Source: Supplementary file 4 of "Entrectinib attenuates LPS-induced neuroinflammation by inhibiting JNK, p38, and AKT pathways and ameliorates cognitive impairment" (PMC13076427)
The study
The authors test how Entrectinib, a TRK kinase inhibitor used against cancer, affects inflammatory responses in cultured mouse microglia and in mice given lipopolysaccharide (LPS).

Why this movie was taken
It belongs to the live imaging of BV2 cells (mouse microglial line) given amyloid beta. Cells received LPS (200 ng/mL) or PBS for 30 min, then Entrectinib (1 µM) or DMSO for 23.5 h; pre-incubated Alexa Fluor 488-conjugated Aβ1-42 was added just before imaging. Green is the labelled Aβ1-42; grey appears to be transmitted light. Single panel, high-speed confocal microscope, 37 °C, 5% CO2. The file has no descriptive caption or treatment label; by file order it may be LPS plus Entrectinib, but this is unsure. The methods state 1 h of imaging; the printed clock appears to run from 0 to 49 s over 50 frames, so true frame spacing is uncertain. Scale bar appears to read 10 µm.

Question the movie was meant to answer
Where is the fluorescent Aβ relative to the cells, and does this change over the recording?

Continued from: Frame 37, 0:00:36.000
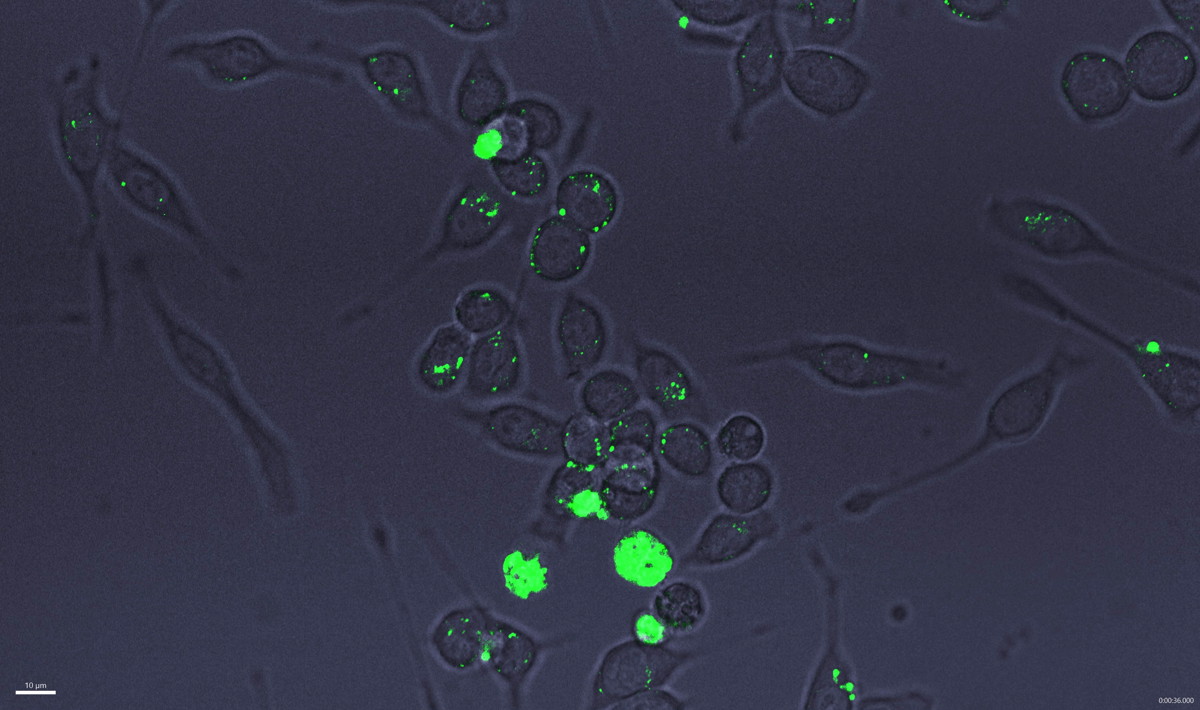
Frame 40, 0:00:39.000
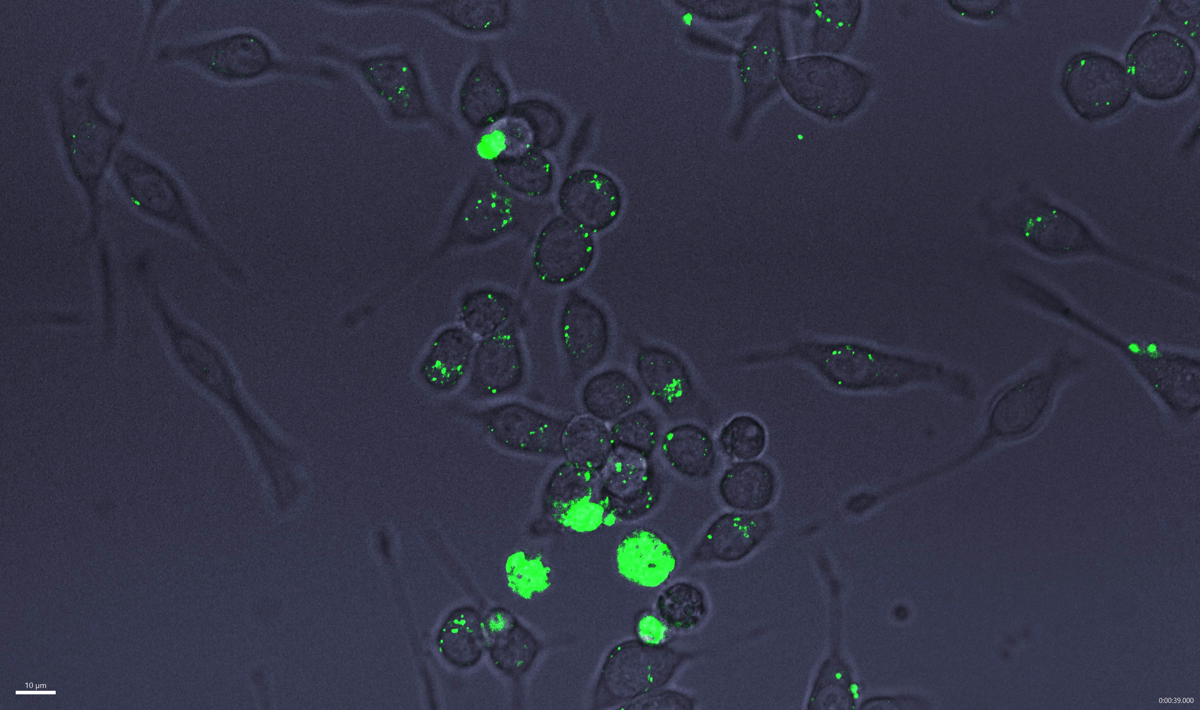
The microglia are still gathering small Aβ puncta and moving them about, as ongoing binding and endocytic traffic would. The small spindle cell at the right of the cluster goes from faint specks to a distinct group over its body, and the one above the cluster draws its scattered puncta into a tighter patch, perhaps endosomes converging near the nucleus. In the trio, the elongated clumps separate back into many puncta within the same cell, so what I called merging was probably close packing, not lasting fusion.

The cluster's deposit changes most. It broadens abruptly in the last step, with a granular fringe reaching over the adjoining cell. That cell may be spreading membrane over it or pulling fragments off, but tilting or a focus shift could also do this. On the far-right process, a second clump brightens beside the long-held one, which shrinks; splitting and fresh capture are both possible.

At the lower paired cells, the refractile mass moves on from the contact to the right cell's edge facing the patchy deposits, and its Aβ haze becomes a compact granular patch there. The Aβ has travelled with the mass, which supports transport across the cell's surface; engulfment remains unproven. The two patchy deposits stay intact.

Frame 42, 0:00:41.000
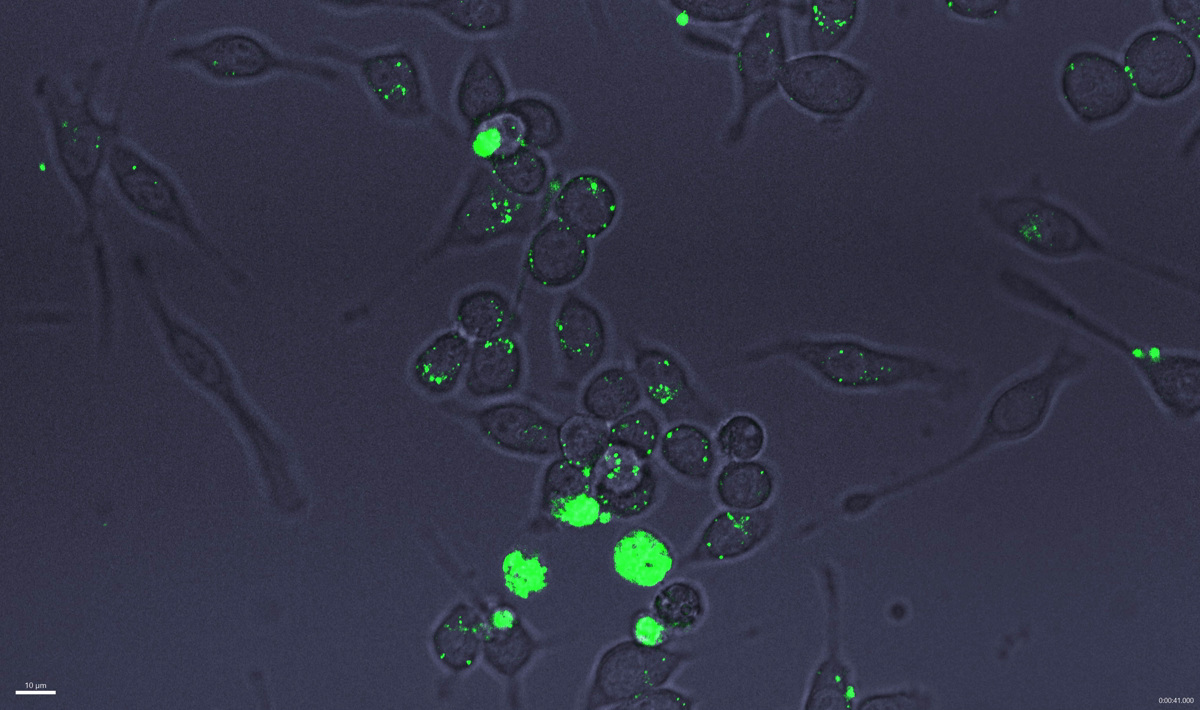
The microglia keep redistributing small Aβ puncta within their own outlines, as endosomes on the move would, while the large deposits stay unconsumed. In the spindle cell above the central cluster, the tight patch I read as endosomes converging loosens into separate puncta within two steps, so that gathering was reversible and not a settled lysosomal pool. The far-right spindle cell does the opposite, drawing its puncta into a small central group. Puncta increase in the bright rounded cell and appear around the edge of its upper neighbour, where surface binding is as likely as uptake.

At the lower paired cells, the granular patch turns dense and compact in one step and stays so. The deposit has now crossed from one edge of the right cell to the opposite edge, about 15–20 µm, while the cell itself hardly moved, so it is probably settling back into the plane there. This favours carriage over the cell's surface, though a passage through the cell cannot be excluded in one plane. A faint string of puncta then stretches from it across the left cell; this could be fragments being taken in, but no piece is seen detaching.

The cluster's deposit keeps its granular fringe through every step, making a momentary focus shift less likely. The two patchy deposits remain intact.

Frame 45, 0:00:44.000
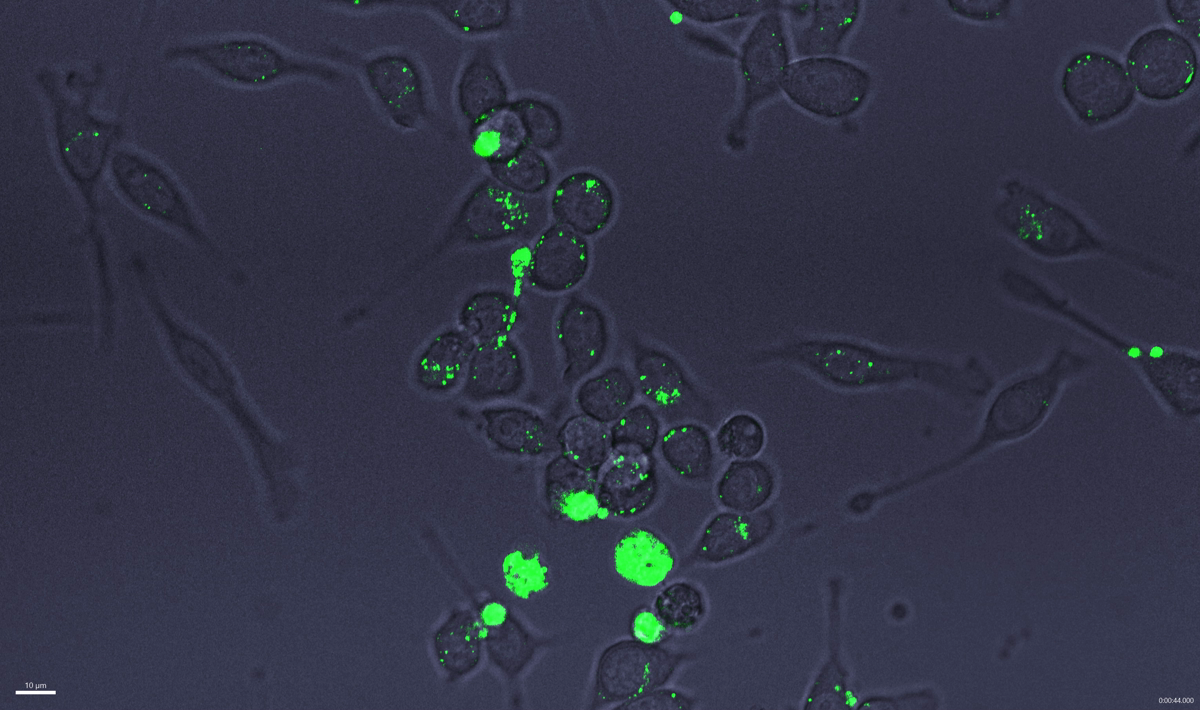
Microglia of the trio now appear to be catching a large Aβ aggregate on a thin process and drawing it toward themselves, the clearest directed movement so far. A fine process already ran from the trio past the lower of the two touching round cells, and only a faint haze of Aβ lay at its far end. A dense clump with a tail then appears at that far end. In the next step a chain of puncta reaches down the process to the trio, and the clump itself shifts the same way by about 6 µm per step, with no process visible beyond it. A shortening process carrying the aggregate at its tip, or retrograde actin flow carrying it along the membrane, would look like this. In other target-capturing cells, filopodia retract after contact and tether the particle to the cell surface (PMC6032007). A sticky strand settling along the process is also possible, and entry into a cell is not shown.

The cluster's deposit loses most of its granular fringe, weakening my case for membrane spreading over it. At the lower paired cells, the faint string gives way to a few larger puncta beside the compact clump. The two patchy deposits remain intact.

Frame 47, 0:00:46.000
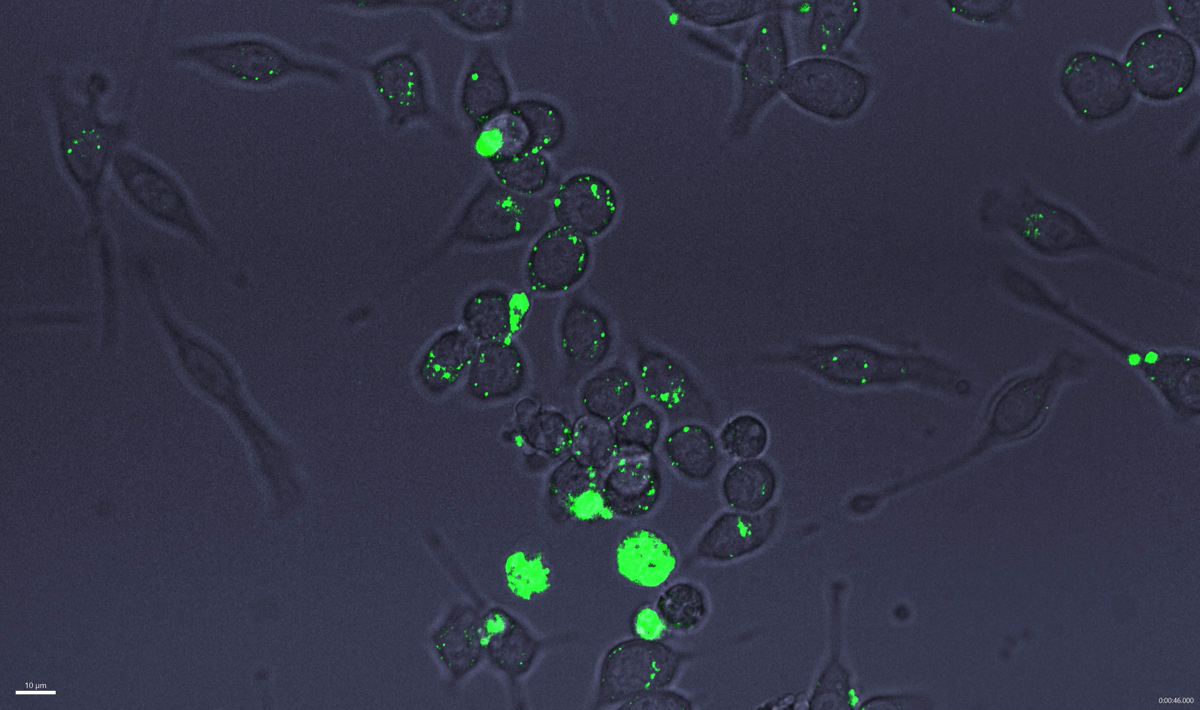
Microglia of the trio go on reeling in the large Aβ clump: it travels steadily along the process and reaches the upper cell's flank, while the chain ahead of it shortens into a compact tail. It covers about 13 µm in two steps. If frames are about 1.2 minutes apart, that is roughly 5 µm per minute, at the top of the 1–5 µm per minute reported for actin retrograde flow along protrusions (PMC2518865). The steady pace and direction strengthen the case for active pulling, by flow or by a contracting process, over a strand merely settling. The clump remains at the cell edge, so entry is not shown.

The elongated cell beside the central cluster shortens, rounds up and pushes out clear, bleb-like protrusions within the first step, with an Aβ clump at the same end, and the blebs are still there in the second. Cortical contraction could cause this during detachment or early death; two frames cannot tell.

At the lower paired cells, the compact clump becomes irregular and now overlaps the right cell, which has broadened around it. That could be early engulfment, or the cell moving beneath it. The two patchy deposits remain intact.

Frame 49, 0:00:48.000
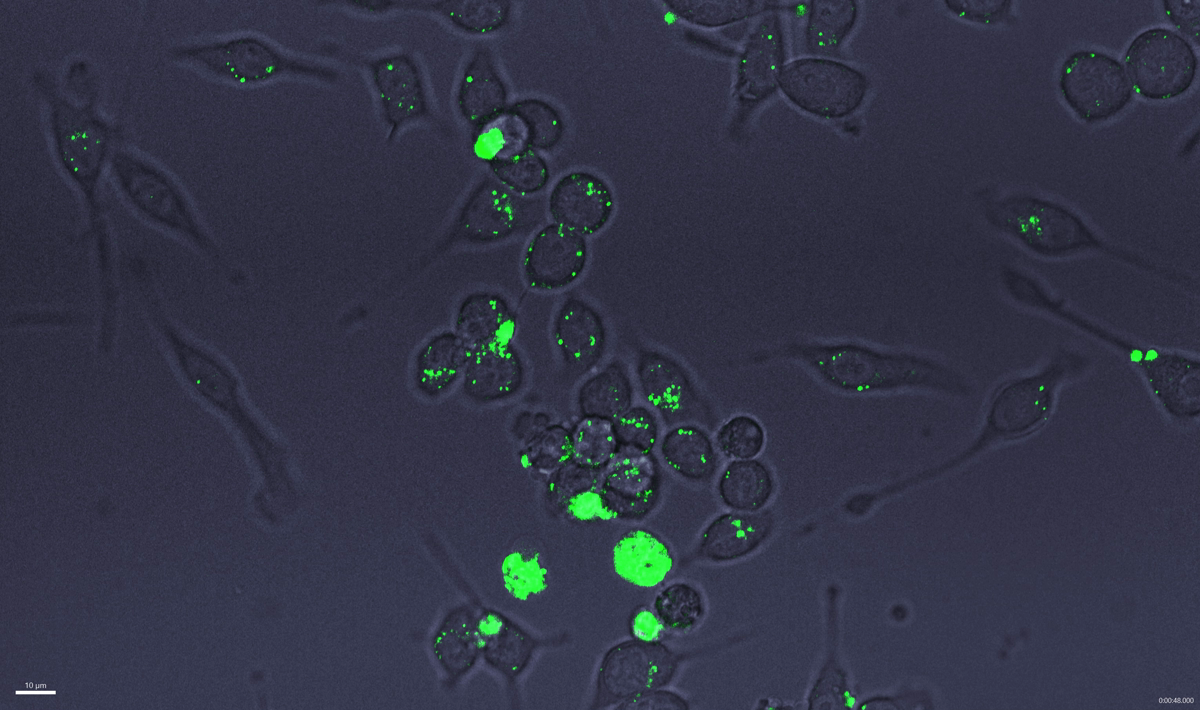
Microglia of the trio keep drawing the captured Aβ inward, now more slowly. The clump slides about 8 µm further along the upper cell's flank in two steps, most of it in the first, becomes slightly smaller and overlaps that cell's edge, while its tail loosens into many puncta spread along the contact with the lower cell. A hair-thin thread still joins the trio's side to the lower of the two round cells behind the clump, as a retraction fibre would, which suits a process that has pulled back while its tip stayed partly stuck. Continued actin-driven pulling could be wedging the aggregate between the cells and shearing pieces off for engulfment. A loose aggregate flattening against the membranes would look similar, and no piece can be followed into a cell.

The blebbing cell beside the central cluster keeps its rounded protrusions, which change shape between steps. Sustained cortical contraction fits early death better than a brief detachment, but the cell has not broken up.

At the lower paired cells, the clump fades to a haze and then returns compact at their contact, which weakens my suggestion of engulfment by the right cell. The two patchy deposits remain intact.

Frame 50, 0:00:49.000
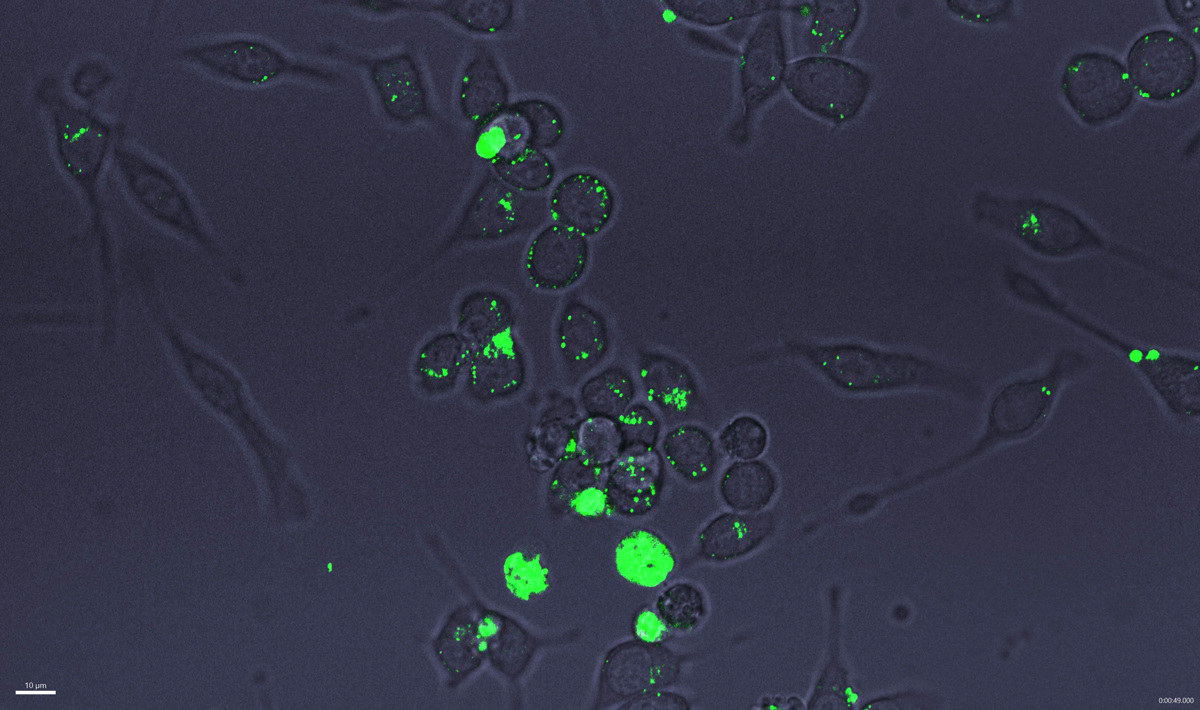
The trio's captured Aβ has slid a little further, from the upper cell's flank into the notch between the upper and lower cells, where it becomes wedge-shaped. Puncta now line the lower cell's margin as well as the contact. Cells gripping the aggregate from both sides, with fragments spreading over the membrane, would look like this. Their position at the rim favours surface-bound Aβ, so engulfment is still unproven.

The blebbing cell now carries smaller, more numerous protrusions and loses its outer clump, while Aβ gathers at its contact with the bright rounded cell. Continuing membrane blebbing supports early death. The cluster's deposit becomes compact again, and at the lower paired cells the left cell's puncta lie closer to the clump.

Over the recording, small Aβ puncta went from rare to common in or on most cells, consistent with binding and probable endocytosis. The two patchy deposits were never visibly cleared. Without an identified treatment or control, none of this can be attributed to Entrectinib.

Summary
Microglia clear Aβ by binding it at the surface, engulfing it and sending it to lysosomes; this movie shows the early, surface-proximal part of that process. At 0 s most BV2 cells carry no detectable Aβ, and most signal sits in dense deposits beside or between cells. Up to 11 s, puncta are few (about 10 to 20 in the field), and many come and go. From about 15 s they accumulate, to about 100 at 29 s and 160 by 43 s, after which the count levels off. Groups over cell bodies tighten and loosen until 49 s, probably as endosomes move. Cells also handle larger aggregates. Between 26 and 40 s a third deposit passes from one edge of a lower paired cell to the opposite edge, mostly out of the plane as a refractile mass. Between 42 and 49 s a clump travels along a process to the trio and wedges between two cells. One cluster cell rounds up and blebs from 45 s. The two patchy deposits are never cleared. The clock probably understates elapsed time, since an hour of imaging would mean roughly a minute per frame.

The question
The movie answers this partly. Aβ lies in three places: dense deposits beside cells, clumps on processes and at cell contacts, and small puncta within or along cell outlines. The distribution does change: puncta go from rare (0 s) to scattered (11 s) to common (29, 43 and 49 s), while the two patchy deposits gain about a fifth in area. Their display is largely saturated, so a loss of brightness inside them could be hidden. Puncta that remain over cell bodies and regroup there favour uptake, but rim puncta, as in the two touching round cells, could be surface-bound. One plane with no membrane or lysosome marker cannot separate these. The paper's two other movies, equally unlabelled, differ: puncta rise about as strongly or more in the first (roughly 20 to 320) and barely in the second (9 to 20). Dishes therefore load very differently, but with one field each, different cell numbers and treatments unidentified, this movie alone cannot assign the difference to LPS or Entrectinib.

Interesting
First, the larger patchy deposit is round, about 14 µm across like a cell, and fills in steadily, mostly between 0 and 22 s, without changing outline. The companion movies show similar Aβ patches on cell-sized granular bodies. It may be a dying cell still binding Aβ, which neighbours fail to clear. I am moderately unsure, because a focus change or a free aggregate would also fit; a viability dye, annexin V and z-stacks would test it.

Second, cells move large Aβ over their surfaces. The trio reels in a clump at about 6 µm per frame along a thin process (42–46 s) before it slows, near actin retrograde flow speeds (1–5 µm per minute, PMC2518865) if frames are about 1.2 minutes apart. The third deposit crosses a nearly stationary cell by 15–20 µm. Directed movement is fairly certain in both; its mechanism is not. Faster volumetric imaging with an actin or membrane reporter, with and without actin or myosin inhibitors, would distinguish active pulling from a settling strand, and surface transport from engulfment.

Third, loading is uneven: some round cells right of the cluster stay nearly empty at 49 s while close neighbours hold many puncta. Receptor level, cell-cycle state, health or local Aβ supply could explain this. The difference is clear in this plane, but its cause is unknown. Z-stacks with receptor, viability and cell-cycle markers, plus an inert bead control, would help.

